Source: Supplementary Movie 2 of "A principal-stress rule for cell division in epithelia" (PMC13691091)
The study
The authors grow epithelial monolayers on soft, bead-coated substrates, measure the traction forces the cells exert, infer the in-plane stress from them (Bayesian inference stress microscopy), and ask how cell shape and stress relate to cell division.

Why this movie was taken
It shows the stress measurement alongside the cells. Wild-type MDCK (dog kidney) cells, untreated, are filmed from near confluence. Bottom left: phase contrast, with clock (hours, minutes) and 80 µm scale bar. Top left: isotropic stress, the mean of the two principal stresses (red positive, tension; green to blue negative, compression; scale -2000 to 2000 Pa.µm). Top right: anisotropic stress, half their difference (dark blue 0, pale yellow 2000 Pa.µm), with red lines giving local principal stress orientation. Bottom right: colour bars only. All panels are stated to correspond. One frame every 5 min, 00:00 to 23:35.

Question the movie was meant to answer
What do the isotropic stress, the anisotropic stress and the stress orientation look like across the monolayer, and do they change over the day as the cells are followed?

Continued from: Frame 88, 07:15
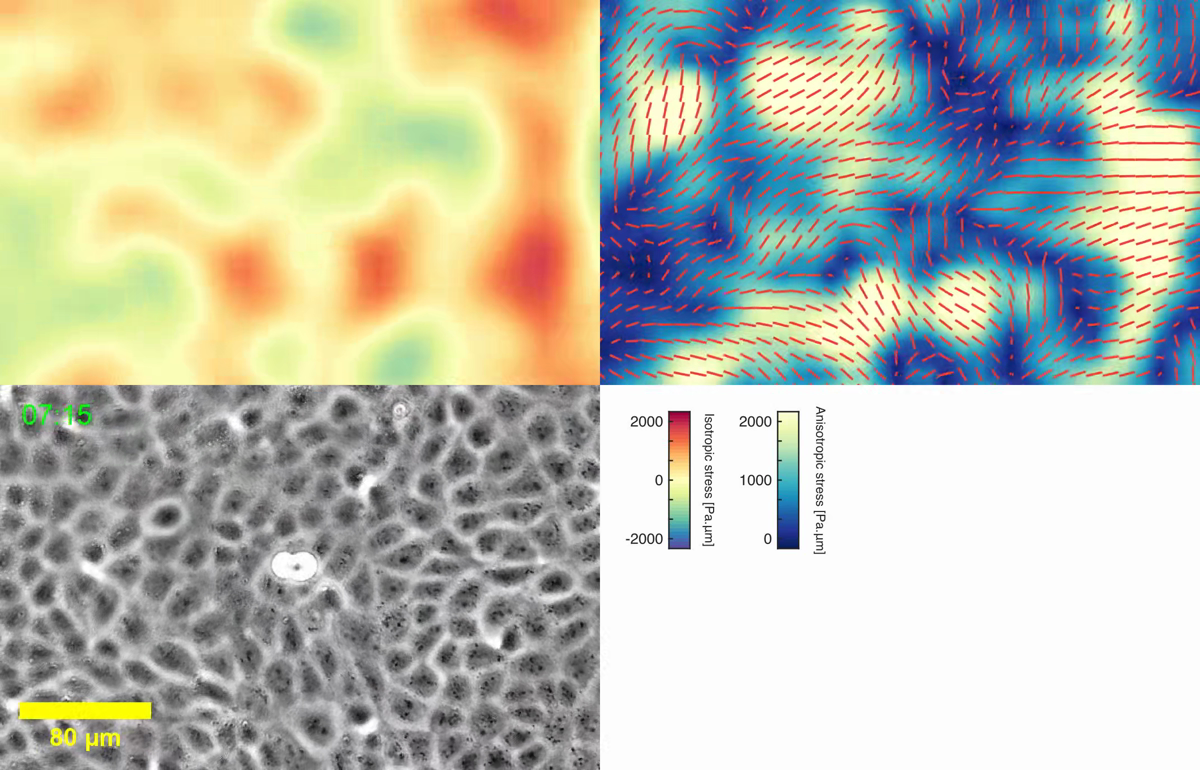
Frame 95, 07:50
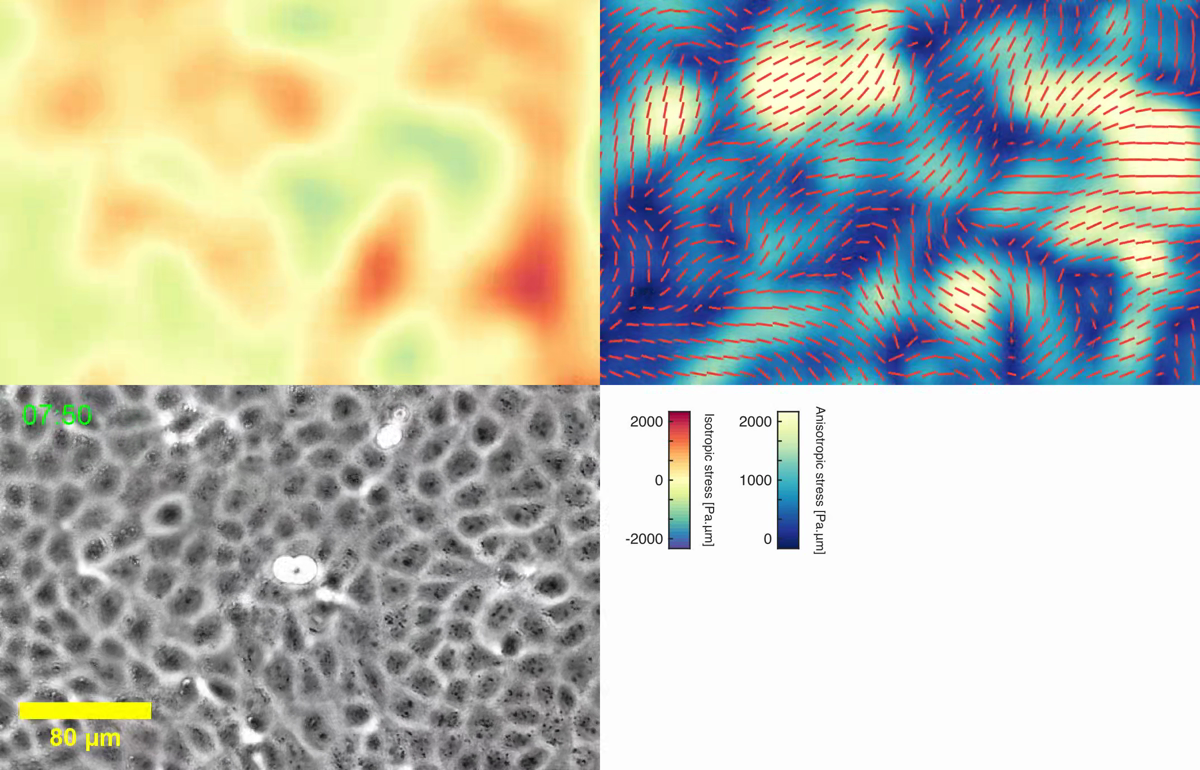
The sheet is shedding one lower tension group while its neighbours keep pulling. The lower-central focus farther left holds until about 07:30, then collapses by 07:40. Directional pulling in the adjoining steep domain and lower-left strip fades later, so the high-anisotropy link to the still strongly loaded oblique domain breaks. Next to the failing focus, a long, thin cell splits at about 07:25, and a bright border separates its two daughters by 07:35. The collapse follows this division within minutes, so it may have interrupted load transfer, but one coincidence alone cannot show this.

Near the upper edge, a cell turns dark and angular with bright borders by 07:20, then gives way to a compact bright body by 07:45 with no daughters, favouring death or extrusion. Anisotropy spreads toward this region from the right-hand band without comparable tension gain.

The lower-left squeeze eases, while compression builds beside the unchanged two-lobed bright cell. A neighbour there rounds up and divides at about 07:45. Compression was already present by 07:30, before the split, so here squeeze and mitotic rounding overlap and division did not start it.

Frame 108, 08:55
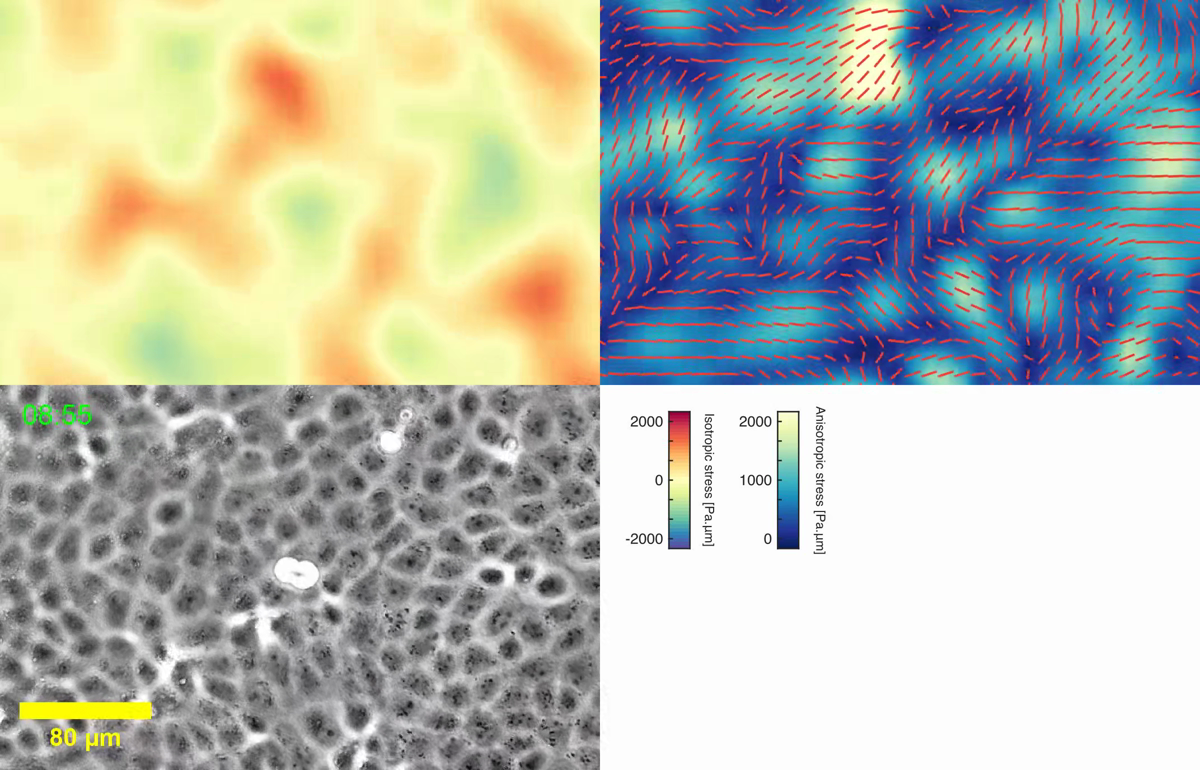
The sheet is losing directional pull over wide areas while total tension gathers in separate groups. The upper-left, oblique lower-central and right-hand domains lose anisotropy, mostly from about 08:20. The right-hand axis stays nearly horizontal, so its orientation outlasts much of its strength. Yet the upper and left-hand tension foci strengthen, probably as active pulls become more balanced between directions.

This is also a burst of proliferation: at least six cells divide between 07:55 and 08:50, spread from the upper left and upper right to the centre and lower left. In the right-hand band one cell splits at about 08:00 into the two dark cells that lie beside a bright border. Stress there was already falling as that cell rounded, from about 250 Pa·µm at 07:30 to near zero at the split, and compression then moves into the middle of the band by 08:45, breaking it again. Tension in the band's lower focus dips by 08:10 and partly recovers.

At lower left, bright borders gather from about 08:35 where another cell divides near 08:50, as compression develops close by. New cells in unchanged space could produce such squeeze, though the order here is too close to call. The two-lobed bright cell stays unintegrated.

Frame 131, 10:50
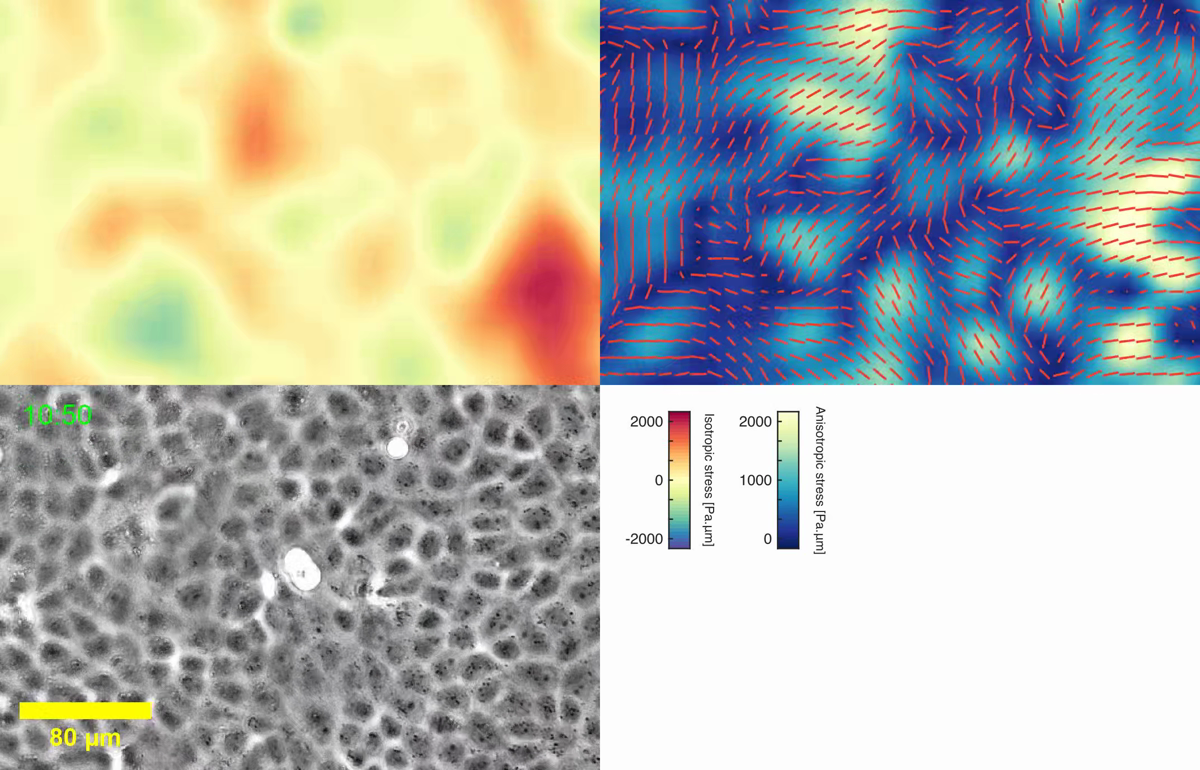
The sheet is concentrating its load into one dominant group of cells. The right-hand lower focus strengthens steadily from about 09:35, passing most earlier peaks and nearing the top of the scale by 10:30, although its cells stay polygonal with no obvious rounding. Stronger contraction or substrate pulling therefore seems likelier than a local shape change, though inference is less certain this close to the field edge. Part of the focus's core has low anisotropy, so cells there are pulled nearly equally in all directions, while its upper flank becomes strongly directional after about 09:50, keeping its nearly horizontal axis.

Elsewhere tension declines. The left-hand and upper foci briefly strengthen and spread around 09:35, then weaken. Three cells divide at about 09:35–09:40, two of them toward the centre and right beside the spreading tension, where about 700 Pa·µm drops to 200 or less within 15 minutes. Dividing cells probably helped pull that extension apart. The lower-left compressed pocket deepens by 09:15 and persists after much of the nearby bright material clears, so the squeeze outlasts that disturbance. The right-hand compressed pocket becomes shallower as the daughters born there near 08:00 settle in. Another cell is splitting right of the centre at 10:50.

The two-lobed bright cell rotates mostly after 10:10, as expected of a loosely attached, extruded body.

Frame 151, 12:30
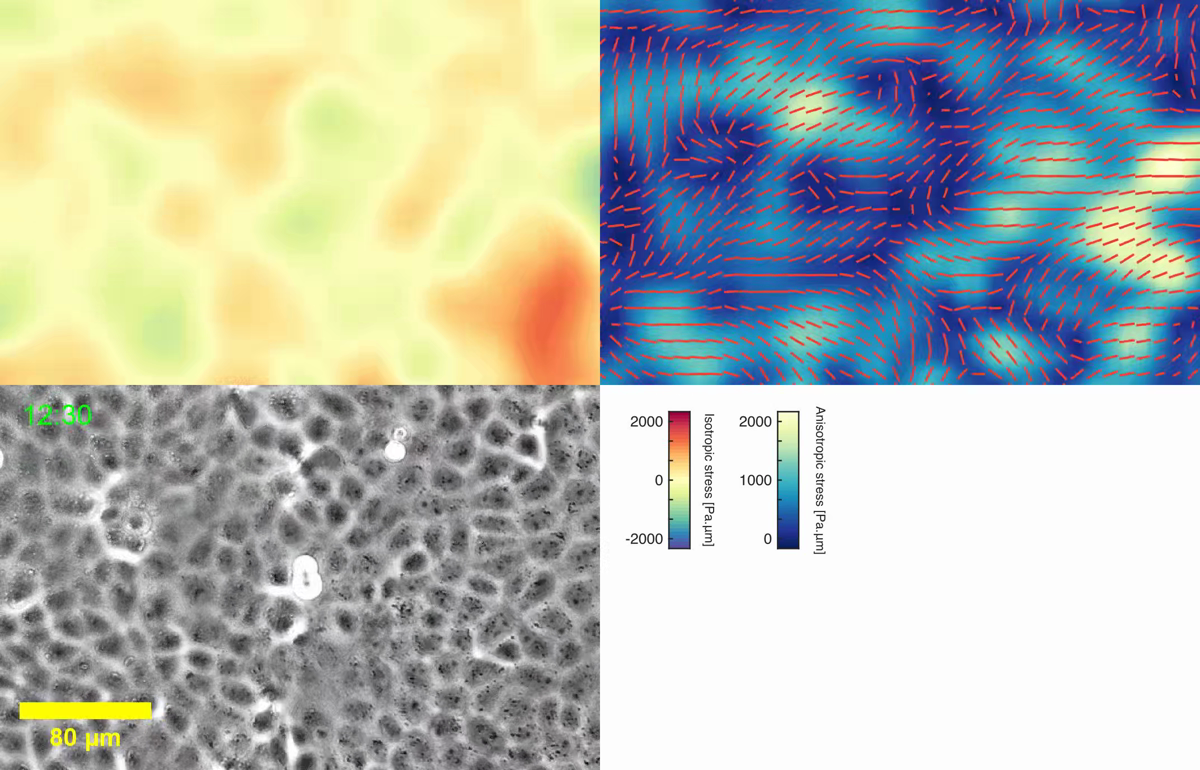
The sheet is dissipating its dominant pull and returning to a shallower stress landscape. The right-hand lower focus holds until about 11:25, then weakens through 12:15, with a slight late recovery. Its flank keeps strong, nearly horizontal pulling that spreads toward the centre as total tension falls, so direction again outlasts load. The upper and left-hand foci fade mainly after 11:40, the lower-left squeeze eases, and upper-right tension rises only briefly around 11:25.

The stress axes also reorganise: a horizontally directed domain grows from the lower left toward the centre, while the steep upper-left domain shrinks and the left-central oblique one weakens. Probably neighbouring groups are realigning their contraction or crawling.

Division continues at a lower rate. One cell splits near the upper right at about 12:10 and one in the lower centre at about 12:20, and local tension weakens at both. In the upper left, cells surround a large granular body from about 11:40 and form a bright-edged rosette by 12:30. Small dark cells are appearing inside it from about 12:25, so this may be an unusual division as well as a developing extrusion. Low anisotropy was already present there by 11:25, so the visible rosette probably did not initiate it. The two-lobed bright cell keeps rotating.

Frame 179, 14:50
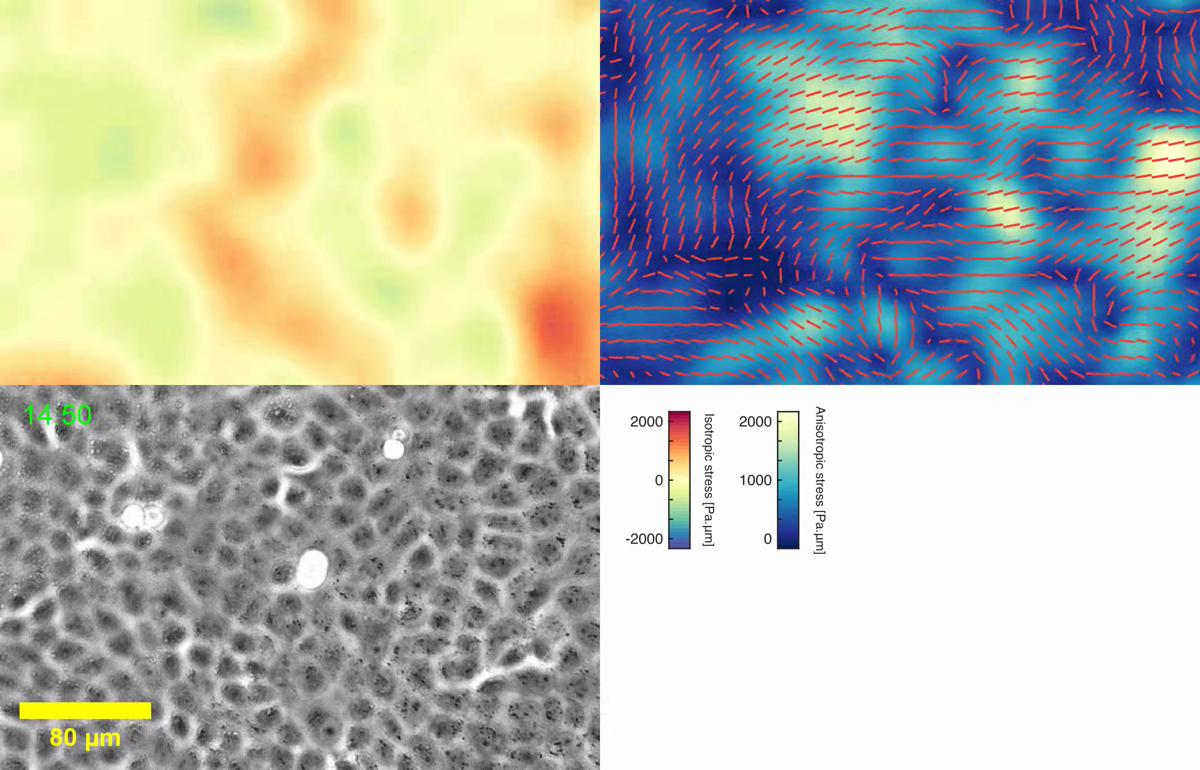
The sheet is rebuilding a long load-bearing chain through its centre. An upper-central focus strengthens by about 13:15, then tension extends downward after about 14:05 and joins by 14:50 into a band from the upper edge to the lower centre. The right-hand lower focus weakens and narrows but persists. Along the band's upper left flank, directional pulling strengthens late with a shallow oblique axis, so neighbours are probably pulling across it; part of its lower half is nearly balanced.

A nearly horizontal axis spreads through the centre by 13:45 while anisotropy there is still low, so orientation can be shared before directional pull becomes strong. The steep left-hand domain regrows, making its earlier shrinkage temporary.

At the upper-left rosette, compression deepens by about 13:15. Small dark cells remain around a pale body that two bright, rounded bodies replace between about 14:25 and 14:50, supporting extrusion of that body. The squeeze becomes shallower but remains, so it probably involves more than that cell. On the right, one cell divides at about 13:40 and another near the upper-right corner at about 14:15–14:20. Tension at the corner drops from about 470 Pa·µm to zero in 15 minutes.

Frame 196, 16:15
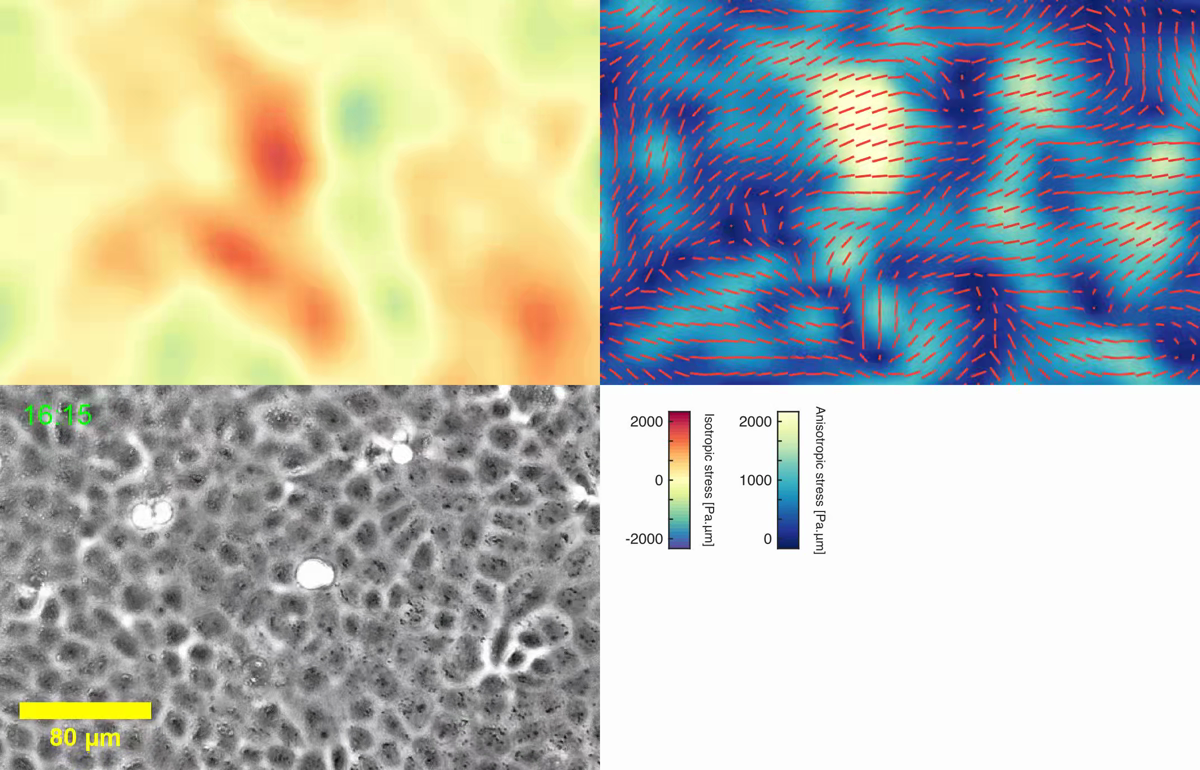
The sheet is tightening its central chain into three strong foci, while the upper-edge stretch slackens. The lower-central group strengthens by about 15:20, the upper-central one climbs from about 15:30 to a peak near 16:00, and the lowest sharpens around 16:00. Unlike several earlier episodes, total and directional tension rise together at the upper-central focus. Anisotropy near the top of its scale there, at least matching isotropic stress, means these cells are pulled mainly along one shallow oblique axis. Lower down, a previously balanced stretch becomes directional by 15:05, also across the chain. Beside the upper focus, a low-anisotropy compressed pocket deepens by 15:45; substrate traction between the two groups probably supports this contrast.

Late, the upper-left squeeze lifts and tension spreads leftward, although the paired bright bodies remain, as expected if they sit above the sheet. The right-hand lower focus weakens, then partly recovers as narrow, dark cells with bright borders emerge nearby around 16:00. Extrusion or junction rearrangement could explain these. One cell near the left edge probably divides at about 16:10–16:15, but no clear division occurs within the chain while it tightens.

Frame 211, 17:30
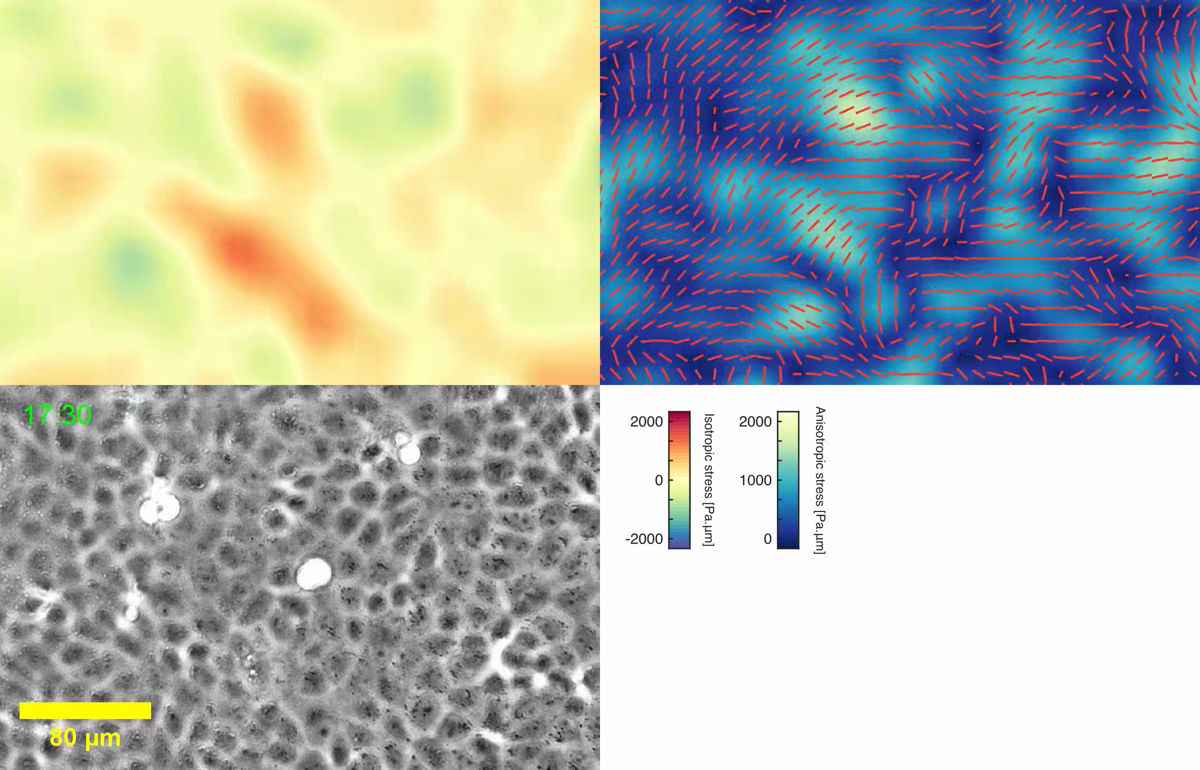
The sheet is dismantling its longest-lived tension group while its central chain hands the load downward. The right-hand lower focus fades after 16:15 and is essentially gone by 17:30. The narrow, dark cells there appeared around 16:00, before this loss, and give way to bright, irregular material. Extrusion or junction rearrangement may therefore have cut load transfer, though earlier dips of this focus recovered and the field edge is close. A cell below it divides at about 17:10, too late to have started the decline.

In the chain, the upper-central focus loses total and directional tension together, as when it rose, so one set of aligned pulls probably drove both. The lower-central focus holds near its peak until about 17:05, then eases slightly. Its anisotropy extends up the left flank, still directed across the chain.

On the left, a cell rounds up and divides at about 17:00–17:05: two bright, rounded daughters flank a bright border by 17:10. Just below, stress goes from near zero at 16:50 to about -560 Pa·µm at 17:10 and -720 at 17:30, so this squeeze develops as the cell divides. Shallow compression also returns in the upper left and emerges at the upper edge.

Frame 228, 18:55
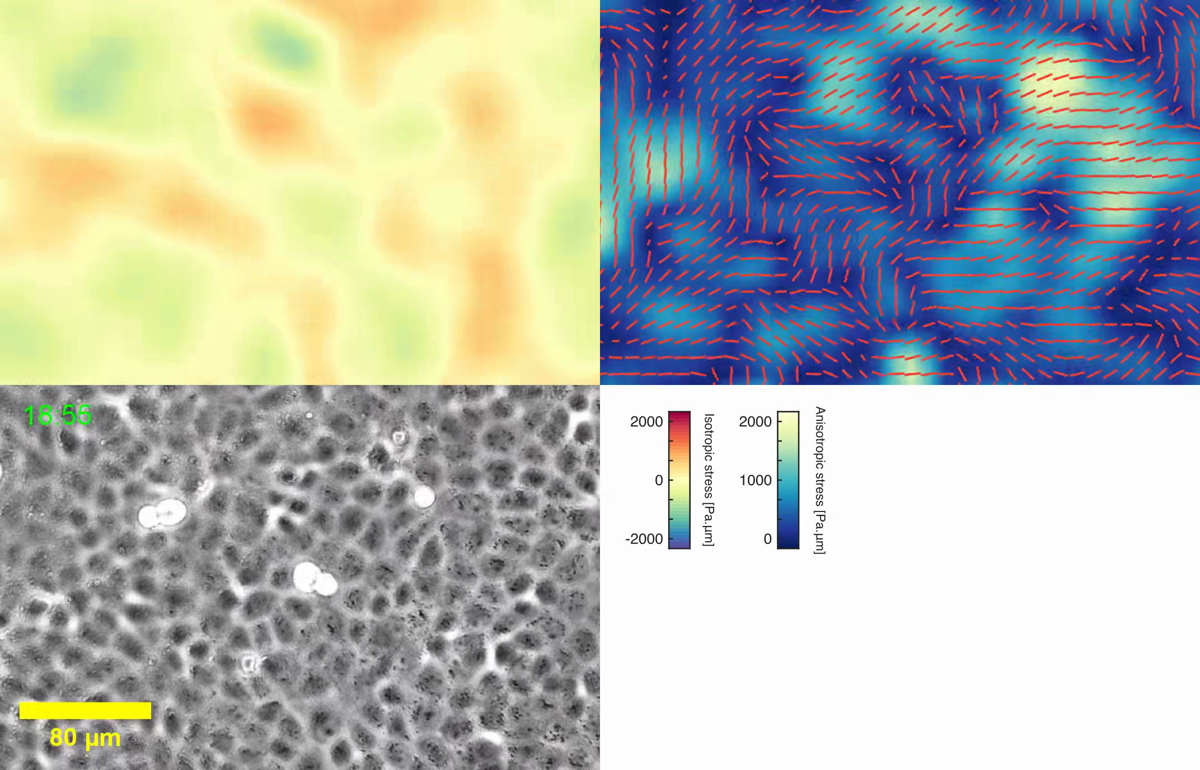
The sheet is abandoning its central chain and rebuilding moderate tension toward the right and left. Both chain foci drop sharply between 17:45 and 18:00, suggesting linked unloading. The lower-central group briefly recovers around 18:40 while the upper one rebuilds by 18:55. The lower group's oblique axis persists until 18:40, then breaks into weak, steeper orientations. A granular body beside that group predates the drop and later gains a bright rim; a dying cell may have contributed, but the partial recovery argues against it being the sole cause.

On the right, directional pulling spreads from about 18:00 with a nearly horizontal axis, ahead of a steep tension band clear by 18:40. The band passes near the lost right-hand focus, where bright material has narrowed, so junctions may have resealed and load transfer was not permanently cut there. The left-hand steep domain also returns late.

At least five cells divide between about 18:05 and 18:40, at both upper corners, lower right, right and centre, mostly after the chain has already unloaded, so division did not start that loss. The lower-left squeeze persists while the two daughters born near 17:05 flatten into dark, ordinary cells, then eases after 18:25; the upper-left one deepens. The central two-lobed body and a drifting upper body remain loosely attached.

